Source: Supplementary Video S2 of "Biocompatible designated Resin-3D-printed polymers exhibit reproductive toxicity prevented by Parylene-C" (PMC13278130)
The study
The authors mature mouse oocytes in culture with inserts 3D printed from commercial resins, with or without a 5 µm Parylene-C coating, and test oocyte quality, including by in vitro fertilisation (IVF) and embryo culture.

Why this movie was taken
It is the in vitro maturation control. Oocytes from CD-1 mice were matured for 16 h in a polystyrene well with no insert, then inseminated for 6 h. Eggs with two pronuclei were loaded into an EmbryoSlide in KSOM medium under oil and imaged in an EmbryoScope+. Transmitted light, no fluorescent marker. The layout is a 4 × 4 grid, Well 1 to Well 16, one fertilised egg per well at the start. The printed clock runs from 6.4 h to 123.2 h; its zero is not stated. No scale bar.

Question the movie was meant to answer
How does each fertilised egg from a control in vitro matured oocyte develop over about five days, and with what timing?

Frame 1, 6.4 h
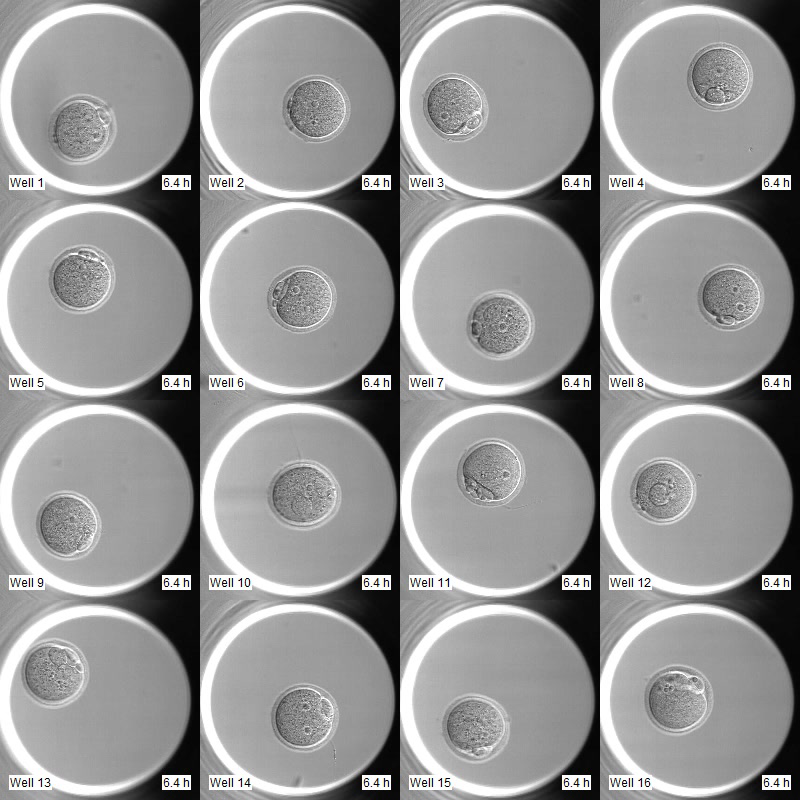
Each well holds one mouse zygote, a single large cell inside its zona pellucida, the glycoprotein shell that will contain the embryo until hatching. In mouse generally, sperm entry makes the egg finish meiosis II and expel a second polar body, and the two parental genomes then form separate pronuclei, replicate their DNA and meet at the first mitosis. Maternal RNA and protein run this first cycle; the embryonic genome takes over mainly at the two-cell stage. Compaction, and then a blastocyst with inner cell mass and fluid-pumping trophectoderm, would follow. Development therefore tests how well the oocyte's cytoplasm matured in culture, here without any printed insert.

All sixteen eggs are still undivided. Small round bodies inside many of them, such as the two well-separated ones in Wells 8 and 14, are probably the dense nucleolus precursor bodies of the pronuclei, whose envelopes are hard to resolve; Well 12 shows a larger round outline that may be a pronucleus. Polar bodies lie under the zona in most wells, and the clustered fragments in Wells 11 and 16 are probably polar bodies breaking up. Evenly granular cytoplasm and intact zonae suggest healthy interphase zygotes, but cannot yet predict which will develop.

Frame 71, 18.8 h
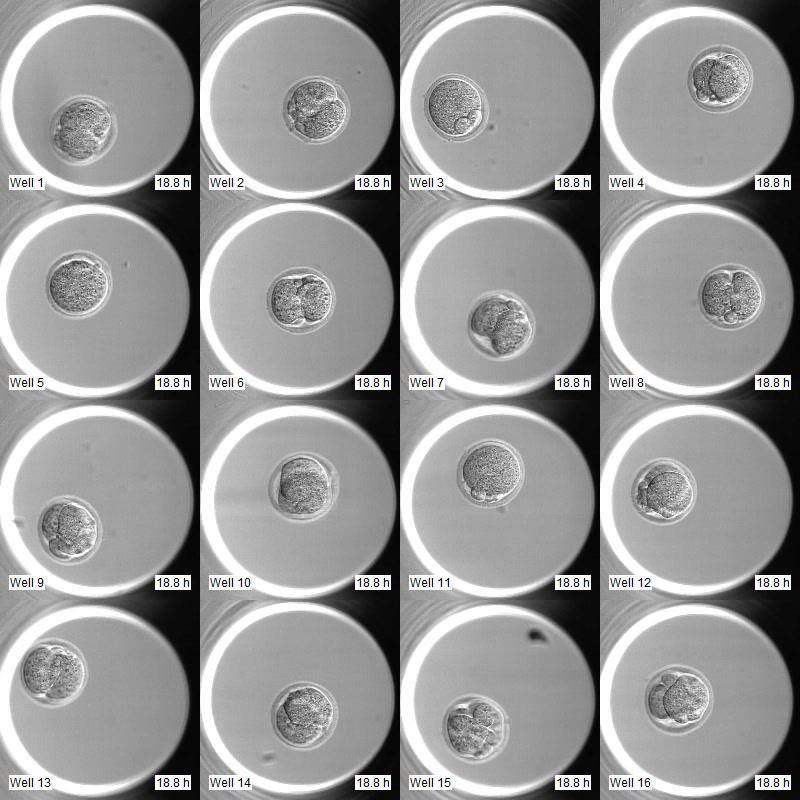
Most of the zygotes have completed their first mitosis, and they did so nearly together. All sixteen still looked undivided at 16.7 h, yet twelve had cleaved by 18.8 h: Wells 2, 12 and 16 by 17.0 h, Wells 6, 7, 9 and 14 at about 17.4 h, then Wells 1, 4, 15, 8 and 13. In Well 6 the nucleolus precursor bodies moved toward the centre, were still visible at 14.7 h, had gone by 16.7 h, and two blastomeres followed. That order fits pronuclei approaching each other and dissolving their envelopes as CDK1 activity rises, then spindle assembly and an actomyosin ring pinching the cell in two. The close timing suggests that the stored maternal cell-cycle machinery works in most of these eggs.

The zona does not grow, so the egg's cytoplasm is simply partitioned, evenly in Wells 6, 8 and 13. Well 15 split into two cells by 18.6 h and now shows several unequal lobes, probably membrane blebbing around cytokinesis rather than extra cells, though fragmentation is possible. Well 10 is flat-sided, perhaps starting to divide. Wells 3, 5 and 11 remain single cells without clear nucleolar bodies, so they may be in mitosis, though delay or arrest is also possible.

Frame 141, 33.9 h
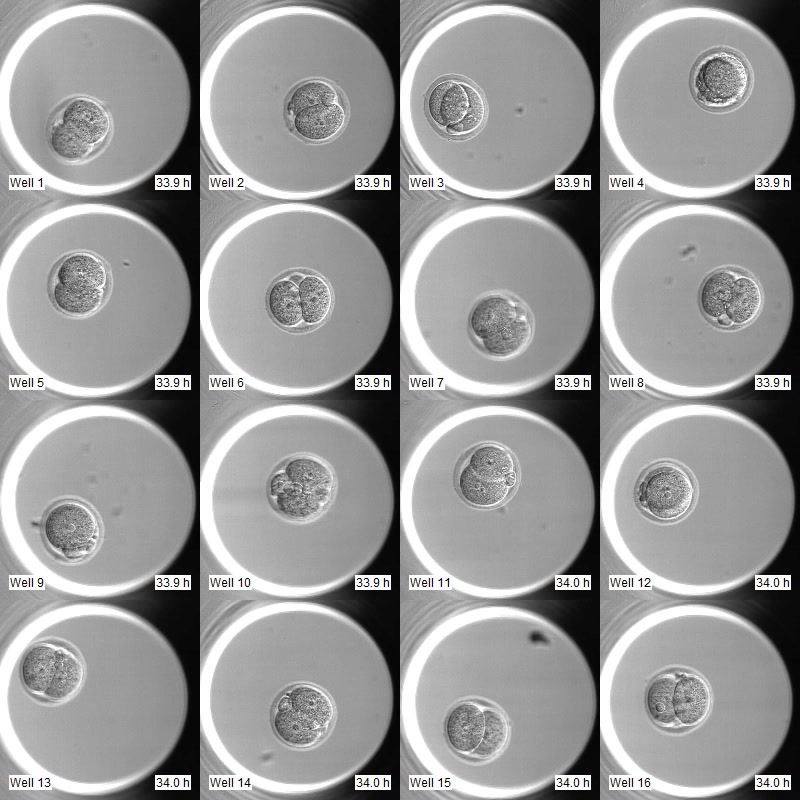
Most embryos are in the long second cell cycle, and none has clearly reached four cells some 15 h after the first wave of cleavage. The late zygotes were delayed by only an hour or so, not arrested: Well 10 finished dividing after 18.8 h, Wells 5 and 11 had cleaved by about 20 h, and Well 3 heaved into lobes from 19.1 h and shows two overlapping cells by about 27 h. Small round bodies have appeared inside blastomeres, clearest in Wells 6, 11, 14 and 15, and are probably nucleolar bodies in re-formed interphase nuclei. In mouse generally, a long G2 at this stage accompanies major genome activation and replacement of maternal transcripts; these images cannot show transcription.

Well 15's lobes were drawn back by about 19 h, leaving two similar blastomeres, so they were blebs. Well 10 still has smaller bodies beside two large cells, suggesting lasting fragmentation. Wells 4, 9 and 12 show one dominant round outline, probably because their blastomeres are stacked along the viewing axis, although unequal cleavage remains possible.

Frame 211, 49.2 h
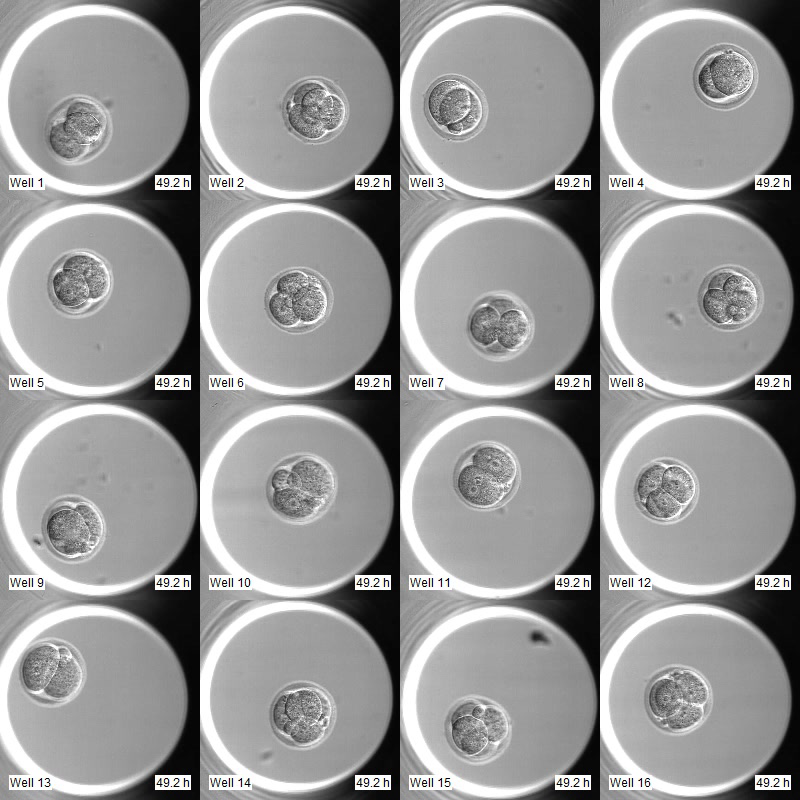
Many embryos have now completed the long second cell cycle and are entering the four-cell stage, but less synchronously than at first cleavage. Well 12 already shows extra blastomeres by 39.0 h, Wells 2 and 7 by 41.6 h, Wells 5 and 16 by 44.2 h, and Wells 6 and 8 by 46.6 h. Well 6 looks three-celled at 46.6 h, with one original blastomere divided beside its still-large sister. Sister cells now run separate cell cycles, although a hidden fourth cell is possible. In mouse generally, passing this division requires embryonic transcription, so these embryos have probably activated their genomes adequately.

Wells 3, 4, 11 and 13 still appear two-celled. Nucleolar bodies in Well 11 suggest intact interphase nuclei, consistent with prolonged G2 or a two-cell block, but delay remains possible. Well 12's similar-sized cells support the earlier stacking explanation; Well 10's smaller bodies persist, leaving its cell count uncertain.

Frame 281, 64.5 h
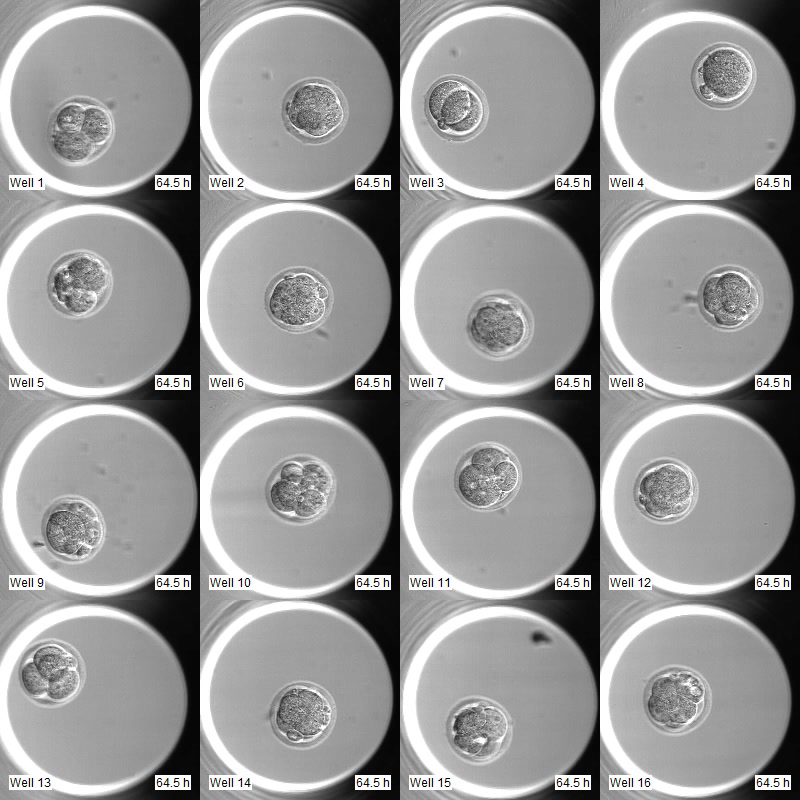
The most advanced embryos have passed third cleavage and are compacting, changing from loosely touching blastomeres into one cohesive mass. Wells 6 and 7 still show about four cells at 54.2 h, more and smaller cells by 56.9 h, and blurred cell boundaries with a smoother outline by 61.9 to 64.5 h. Wells 2, 12 and 14 look similar. In mouse generally, E-cadherin adhesion and actomyosin tension flatten cells together at the eight-cell stage as they polarise, preparing the inner and outer lineages.

Well 4 runs backward: its two blastomeres merge between about 53.1 and 53.8 h into one round cell of nearly twice a blastomere's volume, so the two have fused and the cell is probably tetraploid. Electrically fused two-cell mouse embryos are tetraploid and do not reach term (PMC7290713).

Well 11's second cycle ends at last, at about 60.7 h, when one blastomere divides; its large sister does not. Wells 1 and 13 also gain cells. Bright inclusions, probably vacuoles, appear in Wells 1 and 11 by about 62 to 64 h. Well 3 stays two-celled, probably arrested. Well 10 has many cells but stays uncompacted. One blastomere of Well 5 breaks into fragments from 60 h, while Well 15 looks irregular.

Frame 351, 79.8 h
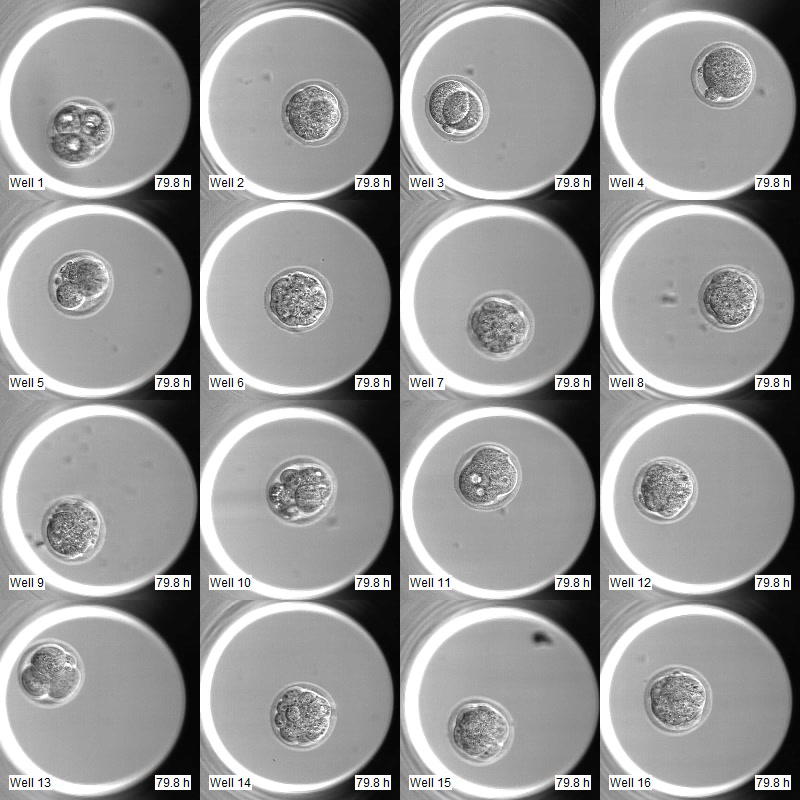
The leading embryos have become morulae and are probably preparing to cavitate, though none has a clear blastocoel. Well 6 loosens or divides around 67.1 h, when a rounded cell stands out, then regains a cohesive outline and gains small dark spots from about 72 to 74.7 h; Wells 7 and 9 look similar. In mouse generally, outer cells polarise, seal tight junctions and move ions and water inward, so these spots could be early fluid vesicles, but lipid or nucleolar bodies would look alike. Well 8 has joined the compacted group, and Well 15 is a cohesive mass by 72.1 h, so its irregular look did not mean deterioration.

The slow embryos diverge. Well 1's large vacuoles appear in one blastomere after another, the third by about 75 h, and Well 11's enlarge in its big undivided cell. No embryo has yet cavitated, so fluid transport here would be ahead of schedule, and degeneration is at least as likely. Well 13's few blastomeres flatten together, suggesting adhesion without normal cell number. Well 5 blebs violently until about 68 h and settles into a few granular bodies, probably dying. Part of Well 10 breaks into bright fragments. Well 4's fused cell and two-celled Well 3 are unchanged.

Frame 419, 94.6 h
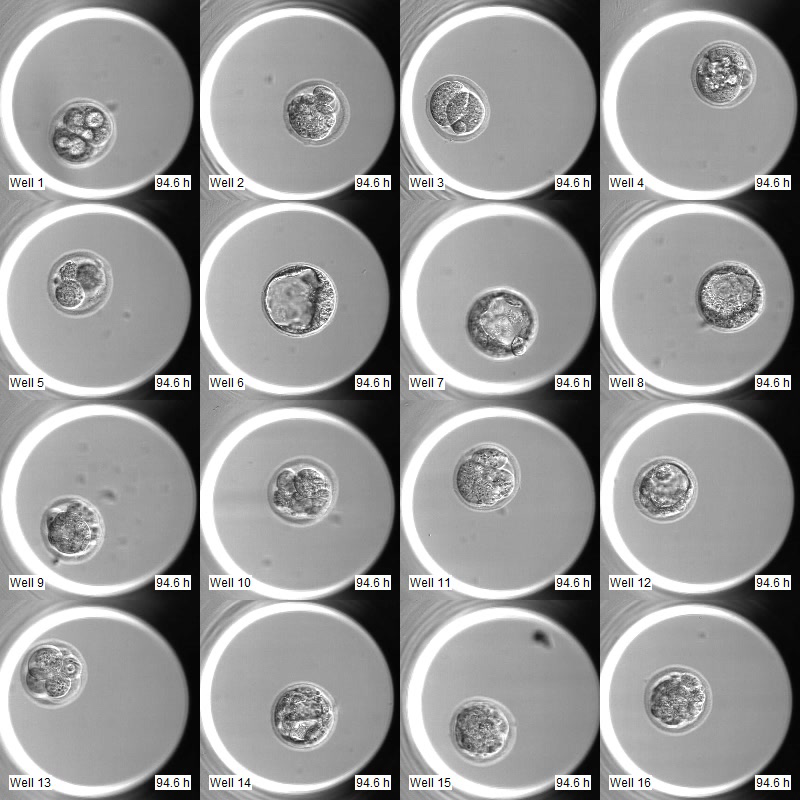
The leading embryos have become blastocysts, pumping fluid into a blastocoel. Well 8 opens a small cavity at about 84.7 h, Well 7 by 85.2 h, Well 6 by 86.3 h, Well 12 by about 89.6 h and Well 14 by about 94 h. In mouse generally, trophectoderm Na⁺/K⁺-ATPase draws water in behind tight junctions, opening microlumens that merge into one cavity; here each first appears as one bright lens. The dark spots of Wells 6 and 7 stay after cavitation and are as dense in slower embryos, so they are not shown to be its source. Well 6's cavity quickly fills more than half the embryo and thins the zona; the thick cells on one side are probably the inner cell mass.

Pressure already finds gaps in the zona. Well 8 bulges out briefly at 91.3 h and withdraws as its cavity collapses by 91.8 h, then refills. Well 7 extrudes a clear bleb from 93.3 h.

Wells 2, 9, 15 and 16 lack a clear cavity. Well 4's fused cell fills with vacuoles from about 86 h; single-celled embryos made by fusing mouse blastomeres do the same (PMC8096435), so cell-autonomous pumping is likely. Well 11's inclusions shrink. Well 10 keeps degenerating as more blastomeres turn coarsely granular. Well 3 remains arrested.

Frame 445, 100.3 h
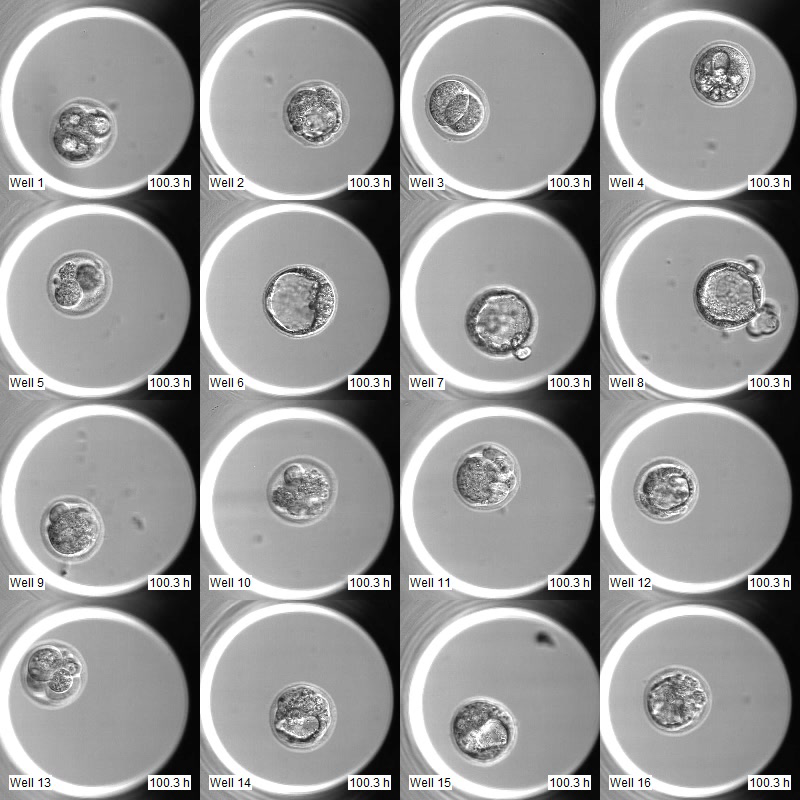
Fluid pressure now drives repeated herniation through the zona. Well 7's smooth, clear bleb swells over 1 to 2 h and shrinks within one frame, four times, with peaks at about 94.1, 96.5, 98.3 and 99.6 h, leaving a small bright body by 100.3 h. That sawtooth fits slow filling and sudden leakage or contraction of a fluid-filled trophectoderm bleb. In Well 8, bulges leave at two sites by about 96.5 h, and one grows, shrinks and regrows as a lobed, cell-like mass. In mouse generally, trophectoderm proteases also weaken the zona; pre-existing weak points could also explain these narrow exits.

Well 12 expands until about 97.4 h, then contracts away from its zona by 98.5 h, and Well 6 dips at about 98 h and refills. Such collapses probably reflect leakage or trophectoderm contraction, with pumping restoring volume.

Well 14's cavity enlarges. Well 15 opens one from about 97.9 h and Well 2 from about 99 h, making them late rather than failed; Well 16 is starting by 100 h. Well 4's vacuoles enlarge and become fewer, perhaps by fusion, within its single cell, while Well 3 remains arrested.

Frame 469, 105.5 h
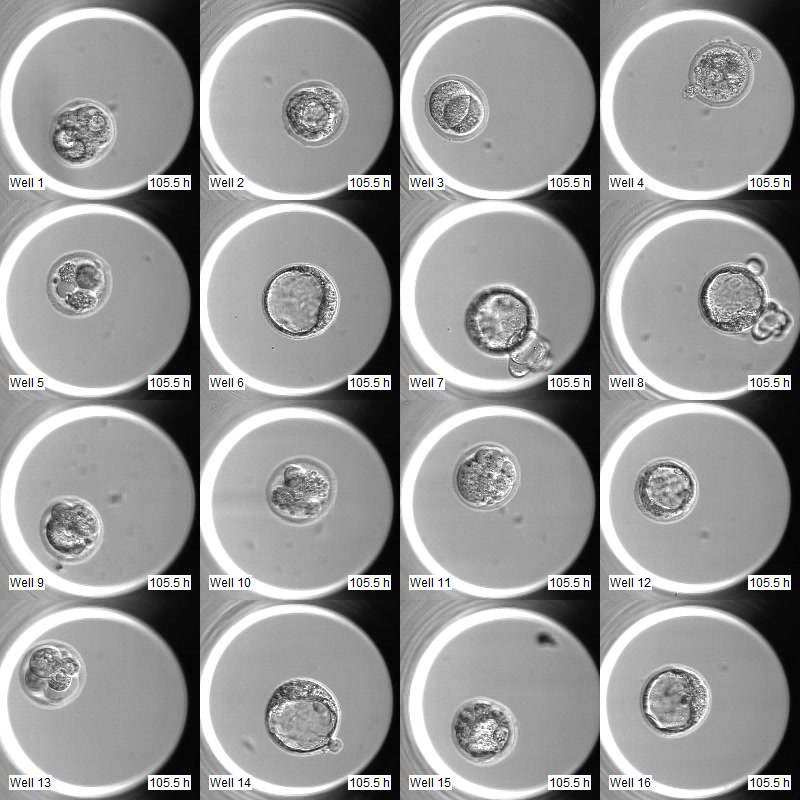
The expanding blastocysts are now herniating cells through narrow gaps in the zona. Well 7's small extrusion almost disappears at 101.1 h, then clear lobes emerge from 102.0 h and build into a multi-lobed mass, more like trophectoderm cells than a fluid bleb. Well 8's protrusions persist and change shape. Well 14's cavity enlarges greatly and a small bleb exits by 104.8 h. Well 16 has a definite large cavity and Well 12 refills. Well 15 collapses completely by 101.6 h and Well 2 by 104.8 h, and both are refilling by 105.5 h, so their trophectoderm reseals. Well 9 gains a clear cavity by about 104 h, bringing the blastocysts to nine.

Well 4 swells and bursts. From about 101 h its fused, vacuole-filled cell expands, enlarging the zona's outline by about 18% and thinning it. Between 103.1 and 103.3 h the cell breaks down, and granular material fills the zona and leaks out at separate points. This marks plasma-membrane rupture and death. Fluid in a single cell therefore pressed on the zona as a blastocoel would, so lysis could have forced these openings.

Well 11 spreads to fill its zona, either swelling or degenerating. Well 3 remains arrested.

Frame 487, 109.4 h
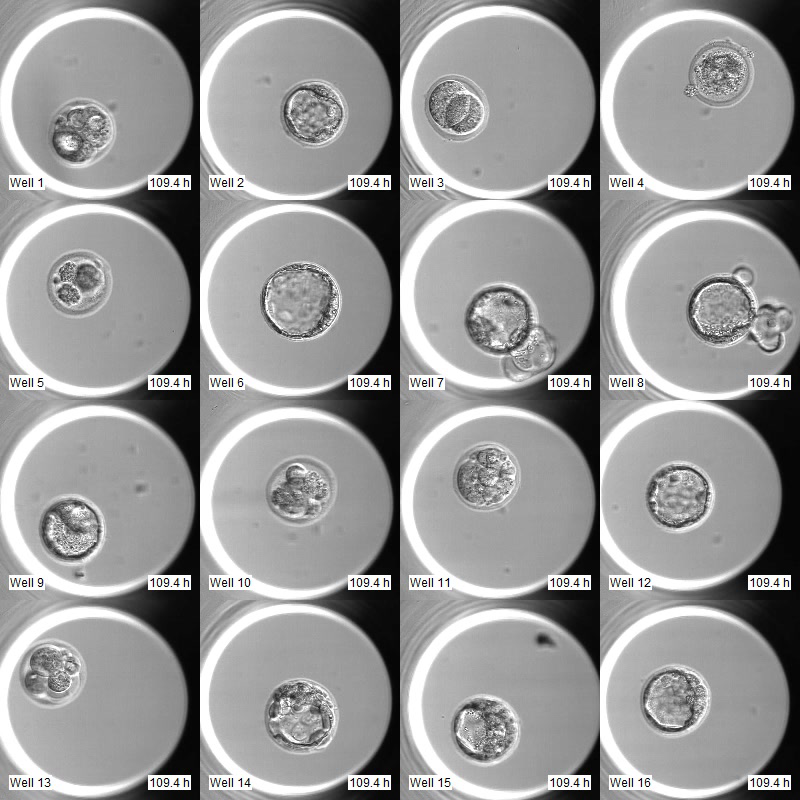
Blastocoel pressure appears to be driving the herniation, as Well 14 shows most clearly. Its bleb enlarges until about 107.5 h and is still out at 108.8 h. By 109.4 h it has gone, while the cavity has shrunk and the wall cells have rounded inward. A leak or trophectoderm contraction probably dropped the pressure and let the protrusion withdraw, though the bleb itself may have burst. Wells 7 and 8 keep their cavities, and their lobed masses stay outside, Well 7's broadening. None has fully hatched.

The slower embryos now pump hard enough to press on the zona: Wells 9 and 12 expand it from about 106 to 107 h and Wells 2 and 15 from about 108 h, after earlier cavities that came and went inside it. Well 16 drops at 107.3 h and starts to refill, the same pattern of slow filling and sudden loss. Well 6 stretches further without a visible breach.

Well 4's zona and contents shrink back, consistent with elastic recoil after rupture and death. Well 11 shows rounded compartments, cells or vacuoles, so simple lysis is less likely. Well 1's vacuoles persist, and Well 3 remains two-celled.

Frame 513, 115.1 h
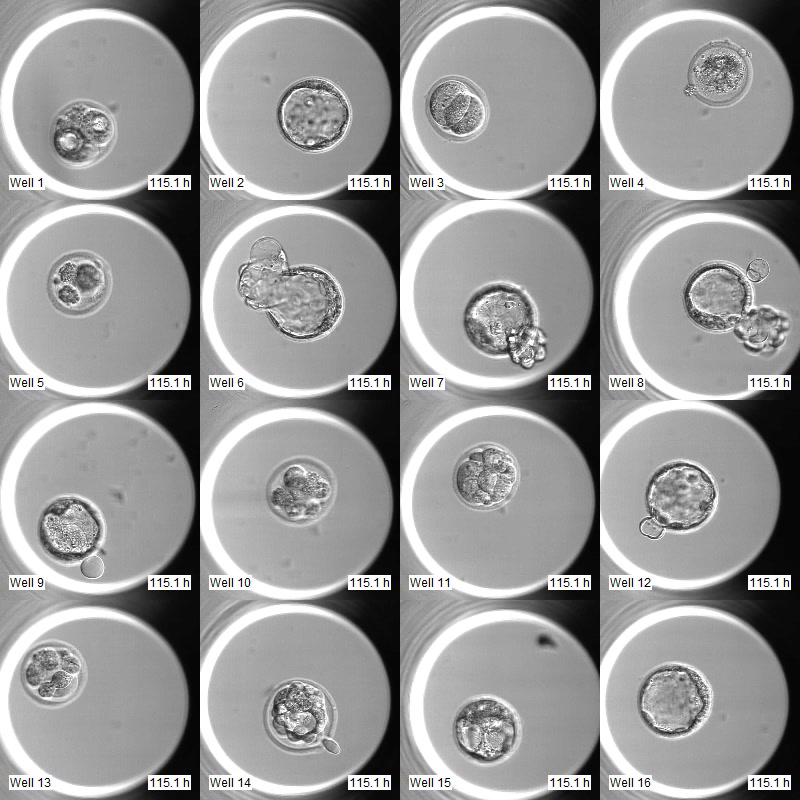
Well 6 has breached its zona and is now hatching. A small bulge appears by 110.3 h, becomes two broad lobes by 111.4 h and keeps enlarging, while the blastocoel stays large and seems to open into the herniation. The trophectoderm therefore probably remains sealed as it bulges out as an epithelium, under fluid pressure and perhaps with zona proteolysis. The exit lies opposite the thick side, my presumed inner cell mass, suggesting mural trophectoderm leads.

Well 14 cycles: it refills and bulges out, collapses at 111.4 h, refills over about 3.5 h with a larger bleb, and collapses again within one frame by 115.1 h with the bleb slack but outside, so pressure loss does not always withdraw a protrusion. Wells 9 and 12 push out smooth blebs by about 112.7 h. Well 9 contracts by 113.3 h without its bleb shrinking, so that bleb is probably sealed off from the blastocoel. Well 7's lobes contract into rounded cells at 111.0 h, spread by 112 h and contract again by 113 h, which favours active contraction over deterioration. Well 8's external mass becomes more lobed.

Wells 2 and 16 expand. Well 15 shrinks and partly refills. Well 11's compartments sharpen, favouring cells over vacuoles, while Well 3 remains arrested.

